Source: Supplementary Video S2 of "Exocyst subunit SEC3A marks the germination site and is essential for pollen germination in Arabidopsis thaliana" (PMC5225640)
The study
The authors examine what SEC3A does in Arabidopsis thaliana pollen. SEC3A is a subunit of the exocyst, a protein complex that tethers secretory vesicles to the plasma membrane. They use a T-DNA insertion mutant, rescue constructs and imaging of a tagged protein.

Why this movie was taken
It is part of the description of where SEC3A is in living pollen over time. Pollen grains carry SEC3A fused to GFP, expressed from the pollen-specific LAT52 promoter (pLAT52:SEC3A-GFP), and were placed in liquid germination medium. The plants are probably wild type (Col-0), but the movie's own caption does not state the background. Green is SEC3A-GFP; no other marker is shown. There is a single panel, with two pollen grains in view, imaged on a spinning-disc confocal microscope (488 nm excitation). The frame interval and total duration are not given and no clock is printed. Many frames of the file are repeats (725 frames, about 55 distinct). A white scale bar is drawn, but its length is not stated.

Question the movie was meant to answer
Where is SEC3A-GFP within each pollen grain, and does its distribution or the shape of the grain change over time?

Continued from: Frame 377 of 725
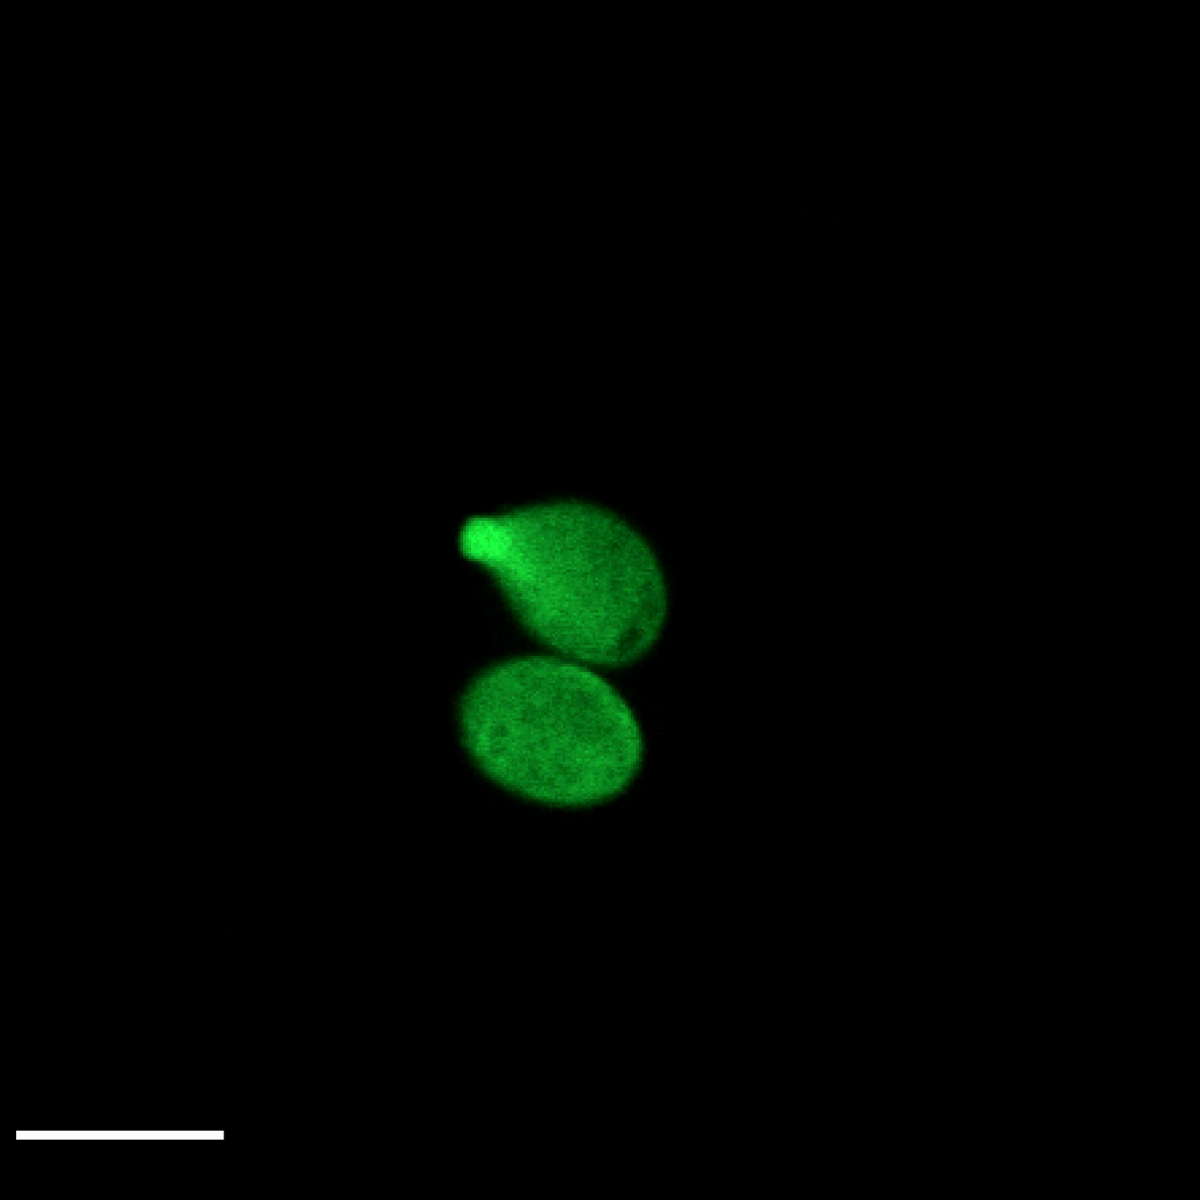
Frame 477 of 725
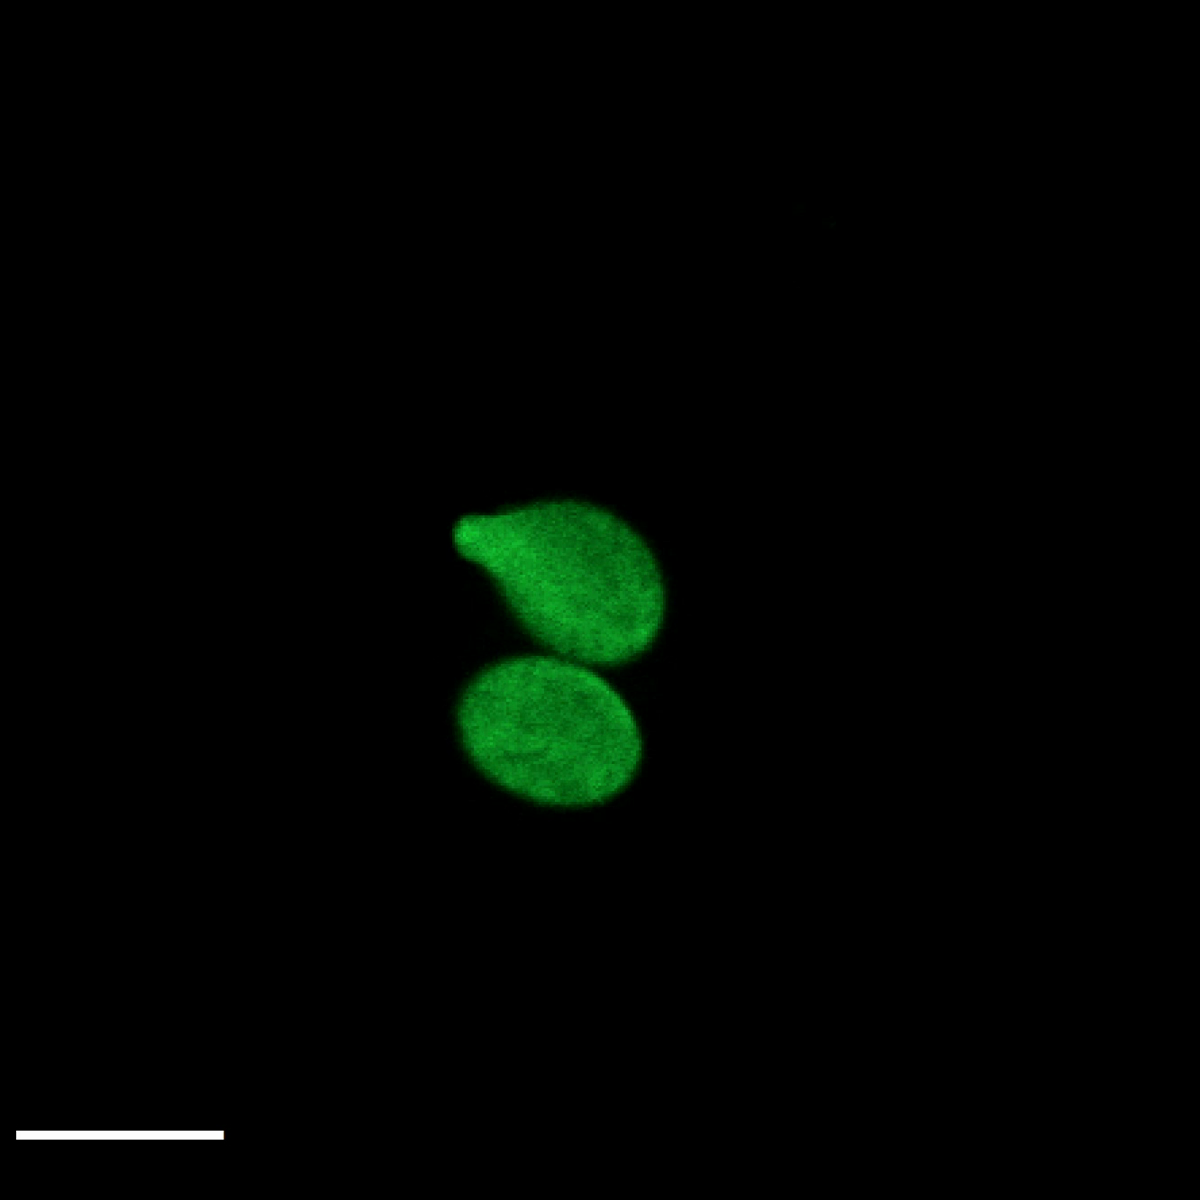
The germinated grain is losing most of its polar SEC3A store while its tube makes a small advance. SEC3A falls stepwise in the tube, from about 1.7 to 1.1 times the lower grain's level, and is weakest shortly before the end, when the tube is barely richer than its base; a small spot at the extreme tip then regains some signal. The tip advances by about a fifth of the tube's width, almost all of it in the two steps in which SEC3A drops fastest, and swings sideways by a similar distance; the grain body hardly moves. The tube may have extended as stored vesicles were used, or bent and tilted partly out of focus, which would dim it too.

The lower grain keeps similar brightness, so general bleaching is unlikely. SEC3A and vesicle-rich cytoplasm may also return to the grain as recruitment relaxes. In other Arabidopsis pollen, a vesicle-associated tip protein was likewise lost from a tube that failed to elongate (PMC4404733). Tip advance doesn't simply follow the amount of SEC3A present.

The rear excluded compartments fade by mid-interval, before tube SEC3A reaches its low point, and SEC3A-containing cytoplasm occupies that end. The lower grain's excluded patch gives way to faint, shifting streaks, suggesting internal movement, but it still forms no pole.

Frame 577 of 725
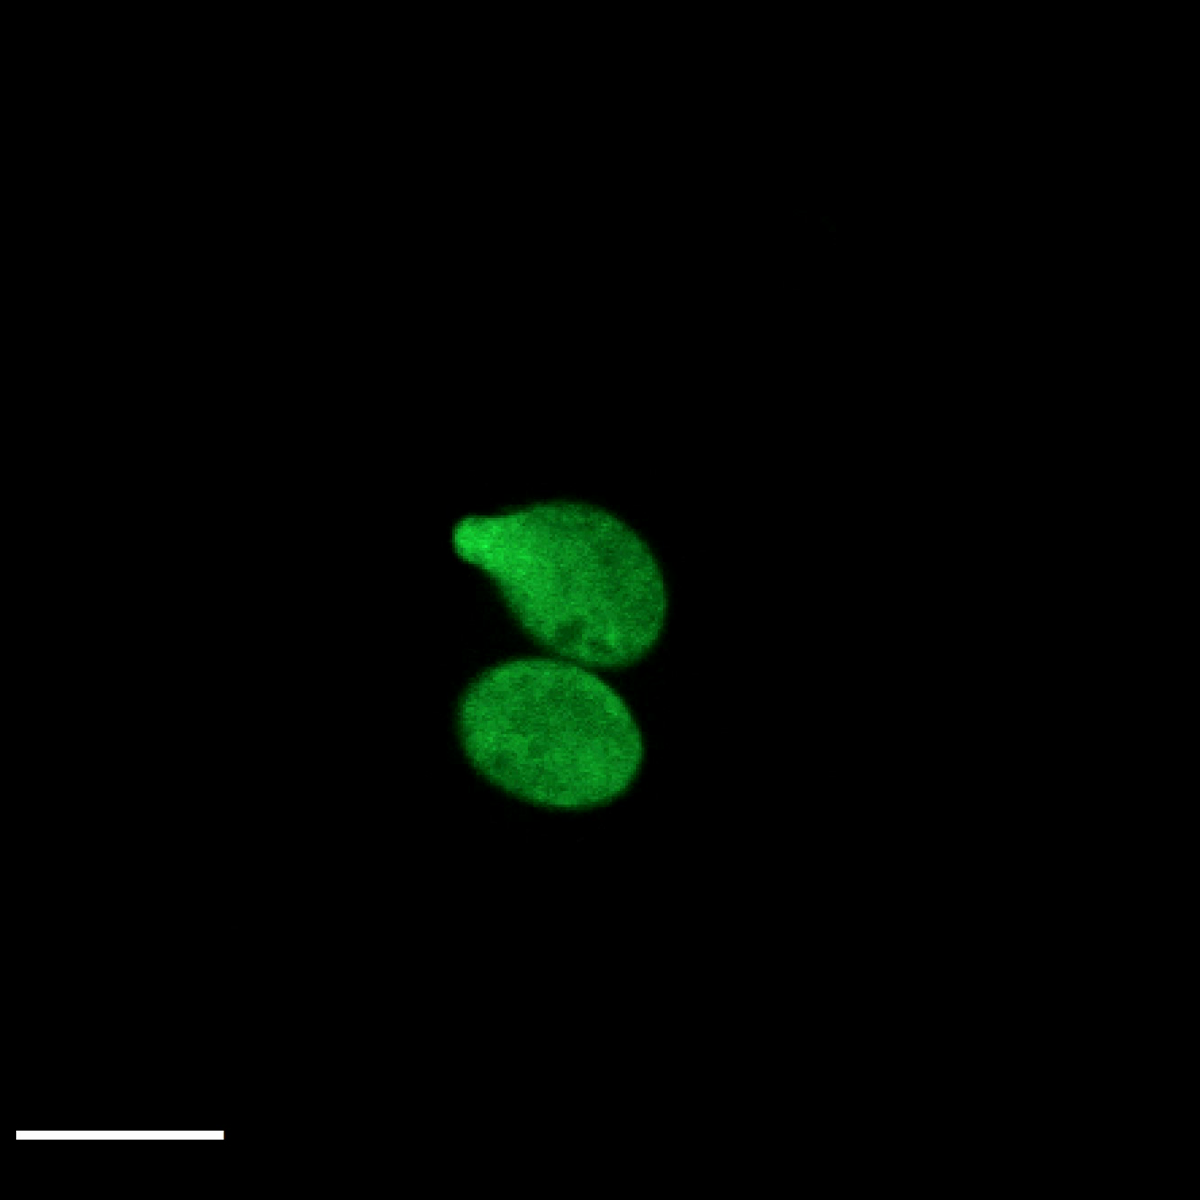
The germinated grain is partly refilling its tube with SEC3A, although the tip doesn't measurably advance. Recovery is uneven: SEC3A first brightens at the tube's neck, slackens mid-interval, returns strongly at the neck while the tip is still weaker, and finally fills the tube to its blunt end. Probably vesicle-rich cytoplasm carrying SEC3A collects at the base, perhaps delivered along actin, before it reaches the apex. The tube ends at about 1.4 times the lower grain's level, having regained roughly half of what it lost. The earlier loss was therefore partly reversible, so this site can still recruit SEC3A after germination. Renewed accumulation without elongation suggests that SEC3A in the tube is not by itself the limit on growth.

At the rear, compartments excluding SEC3A reappear faintly at first and then form irregular patches beside the lower grain. Their return alongside the polar pool could mean that cytoplasm shifts tubeward, but a small tilt or focal change could produce both. The lower grain's faint internal patches keep shifting, with no pole or bulge.

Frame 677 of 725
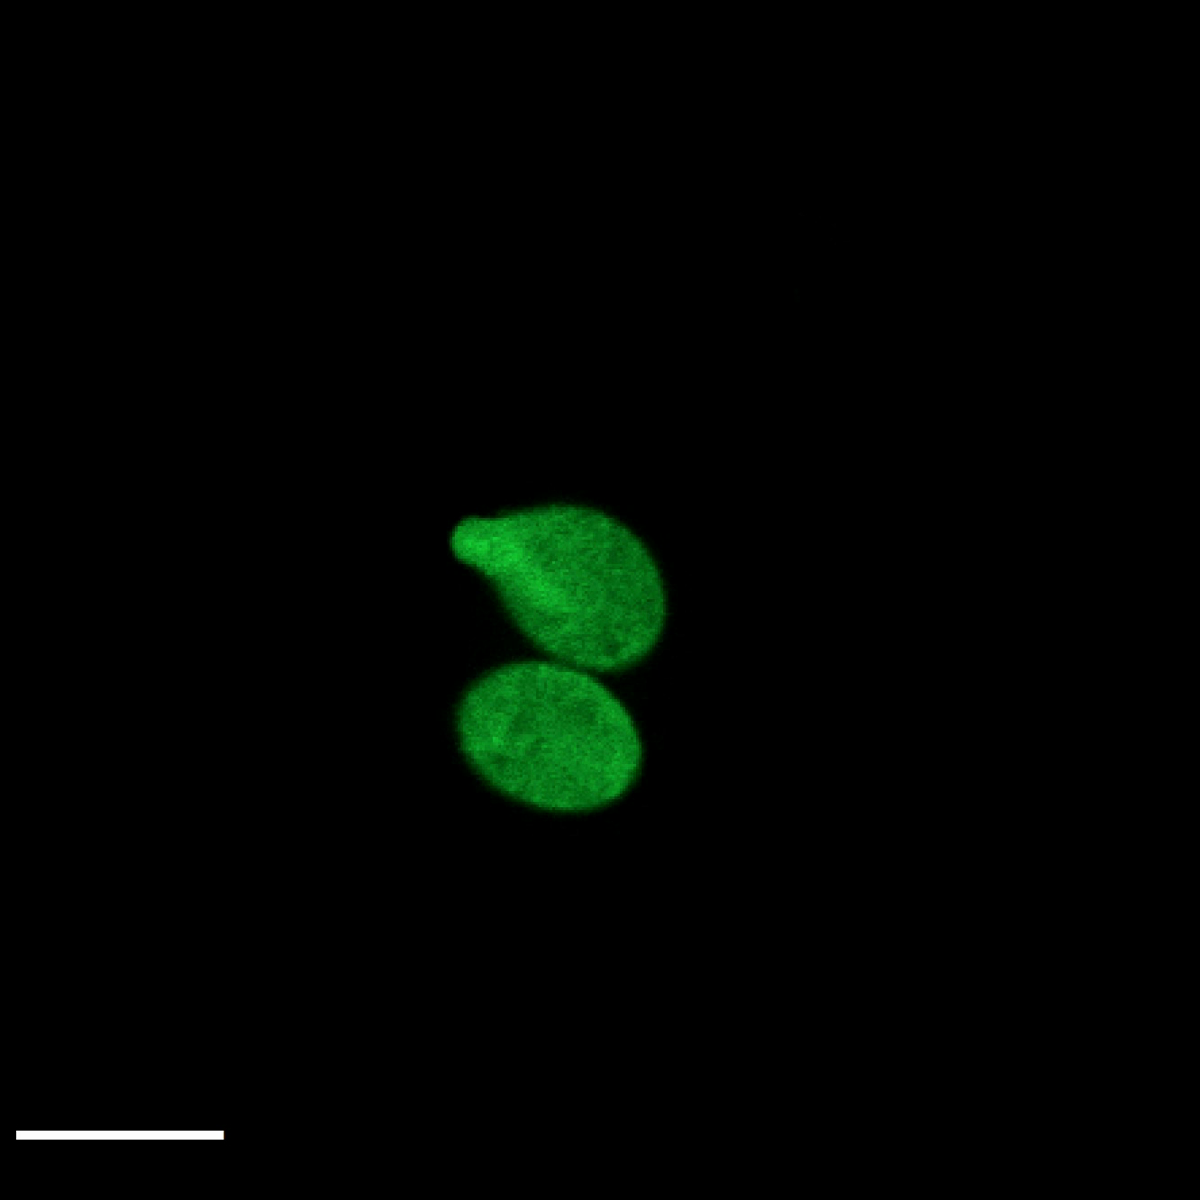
The germinated grain is letting its polar SEC3A pool spread from the tube back into the grain body, while the tip hardly moves. The tube stays bright for most of the interval while SEC3A extends inward from the neck. Late on, a separate patch brightens inside the grain while the tube is still strong, and by the end the tube is dimmer and a continuous tongue runs from its neck along the flank facing the lower grain. Probably this is vesicle-rich cytoplasm moving along actin tracks. In growing pollen tubes, cytoplasm circulates to and from the apex, so the tongue could be outgoing supply, returning material or both; whole-cell signal can't tell which.

The rear excluded compartments fade early, leaving a small spot, while tube SEC3A is still high. During the previous loss, too, they had largely gone before the tube reached its low point. A direct exchange of cytoplasm between the two ends should change both together, so this timing argues against it; vacuole rearrangement or a tilt could clear the rear independently. The lower grain's faint internal patches and streaks keep moving, still without a pole.

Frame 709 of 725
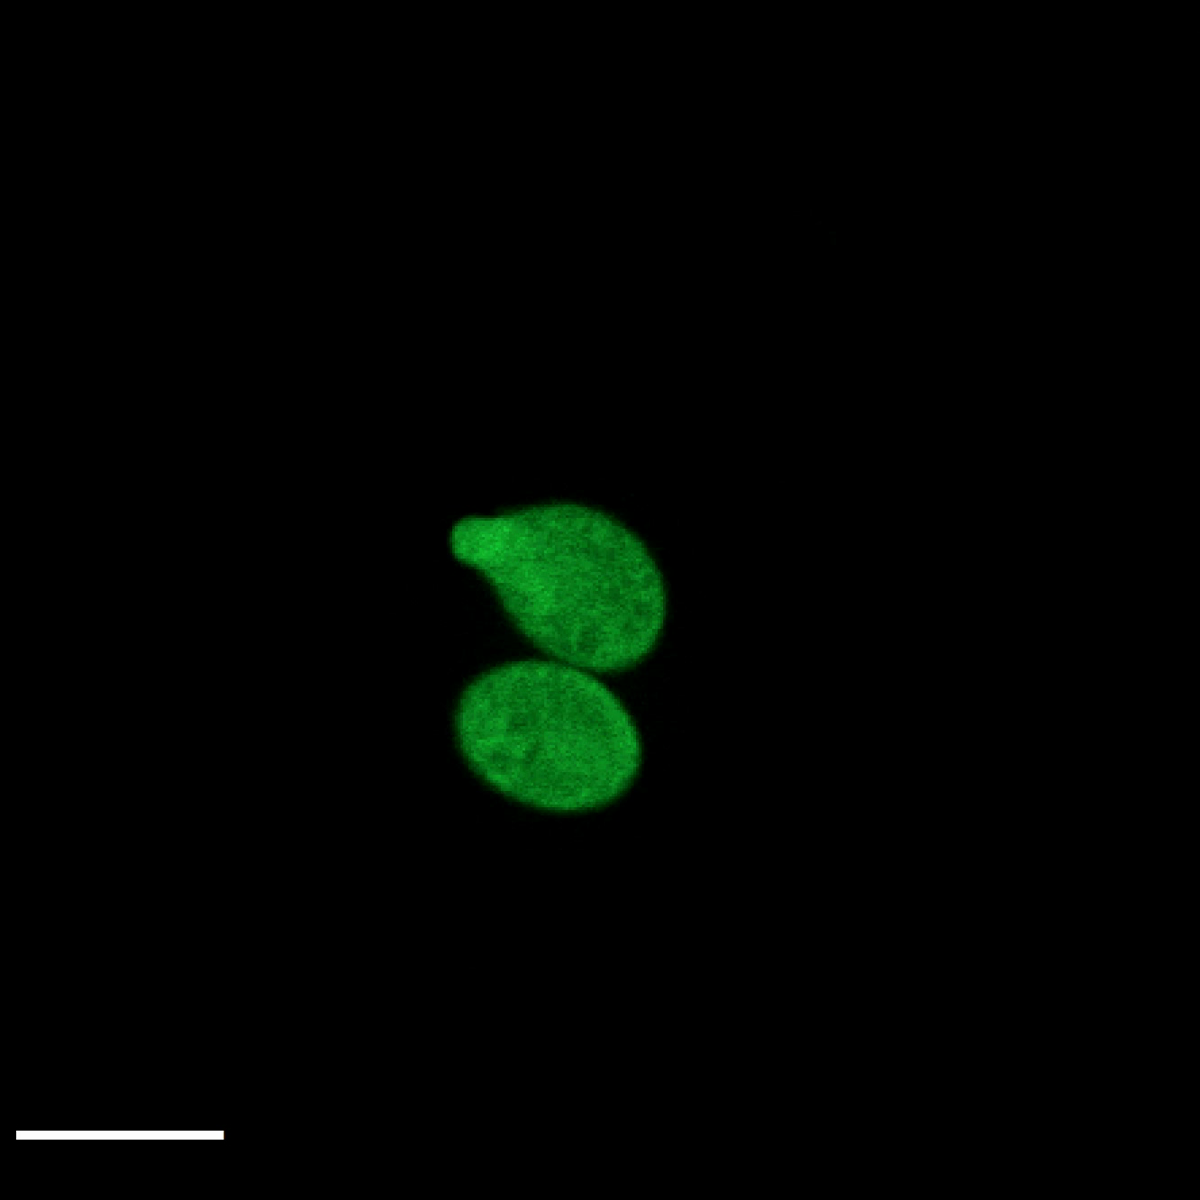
The germinated grain is breaking up the SEC3A tongue that ran into its body, and its polar pool stays weak while the tip remains where it was. The change comes in a single step: behind the neck the tongue fades into a broader, weaker patch along the flank facing the lower grain, and the tube doesn't gain what the tongue loses. Tube SEC3A slips slightly instead, to about 1.2 times the lower grain's level, close to its weakest phase earlier. The tongue was therefore a passing stream or pocket of vesicle-rich cytoplasm, not a fixed structure, and it more likely dispersed into the body than moved into the tube, though material leaving the focal plane would look the same.

At the rear only faint streaks exclude SEC3A, without the distinct compartments seen earlier, so no large vacuole-like space is visible there as the movie ends. With so little polar SEC3A and no tip advance, this tube has not switched to sustained growth within the recording.

The lower grain's excluded patches shift again and its edge looks slightly brighter in places, but no pole forms. It ends ungerminated, so similar cytoplasmic movement occurs without polarization.

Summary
A pollen grain germinates by focusing secretion on one site, where turgor can push out wall that new material is softening and extending. From other work, the exocyst tethers the vesicles involved; this movie shows only SEC3A-GFP. At frame 1 the upper grain already held a SEC3A cap at one tapered end. The cap weakened and spread by frame 101 without disappearing, partly tightened by frame 201 and strengthened by frame 253. At frame 277 a short, blunt tube is present there, filled with SEC3A. It appears in one step together with a 1.6-fold brightening of both grains, so recording was probably interrupted and the emergence itself wasn't captured. The tip then held still to frame 377. By frame 477 it had advanced about a fifth of the tube's width while losing most of its SEC3A. The tube refilled about halfway by frame 577 with little advance, SEC3A then extended back into the grain (frame 677), and that tongue faded while the tube stayed weak (frame 709). SEC3A thus probably cycles between a persistent site and the cytoplasm, and the tube never entered sustained growth. The lower grain never polarized or germinated. Real durations are unknown.

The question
The movie answers this clearly for overall distribution and shape, and partly for subcellular location. In the upper grain SEC3A is cytoplasmic but enriched at one pole (frame 1). The enrichment weakens and recovers there (frames 101 to 253), then occupies the tube seen at that pole (frame 277) and fluctuates, ending weak (frames 377 to 709). The grain changes from oval to bearing a short tube. The lower grain stays oval, with SEC3A throughout its cytoplasm and only shifting internal patches. Plasma membrane, vesicle and cytosolic pools can't be separated without markers. One germinating grain shows that polarization preceded outgrowth, not that SEC3A caused it.

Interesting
1. The cap weakens by about a third and recovers at the same end before germination (frames 101 to 253), but never vanishes. A lasting Rho GTPase or PIP2 domain could hold the site: Rho GTPase activators gather at the Arabidopsis germination site before outgrowth (PMC12043234). I'm confident of the recovery, unsure of what holds the site; focus could contribute. Imaging SEC3A with Rho GTPase and PIP2 reporters, and photobleaching the cap, would test it.

2. SEC3A abundance and tube advance are poorly matched: the tip is still with much SEC3A (frame 377), then advances slightly as SEC3A falls (frames 401 to 451). Exocyst activity or wall stiffness may limit growth, or growth may use up stored vesicles. A vesicle-associated protein, ARO1, also left a bulged Arabidopsis tube that stopped growing (PMC4404733), so this tube may be stalling. Confidence is low to moderate, since the tip also swings sideways and tilt could mimic both changes. Timed three-dimensional imaging with a cytosolic reference, secretion and pectin markers would test it.

3. Rear compartments excluding SEC3A fade before tube SEC3A reaches its lows (frames 427 to 451 and 627 to 677) and return as it refills (frame 577). The mismatch on the way down argues against a simple exchange of cytoplasm between the ends; vacuole rearrangement could lead, or tilt could alter the rear. Confidence is low. A tonoplast marker and mild actin disruption would test it.

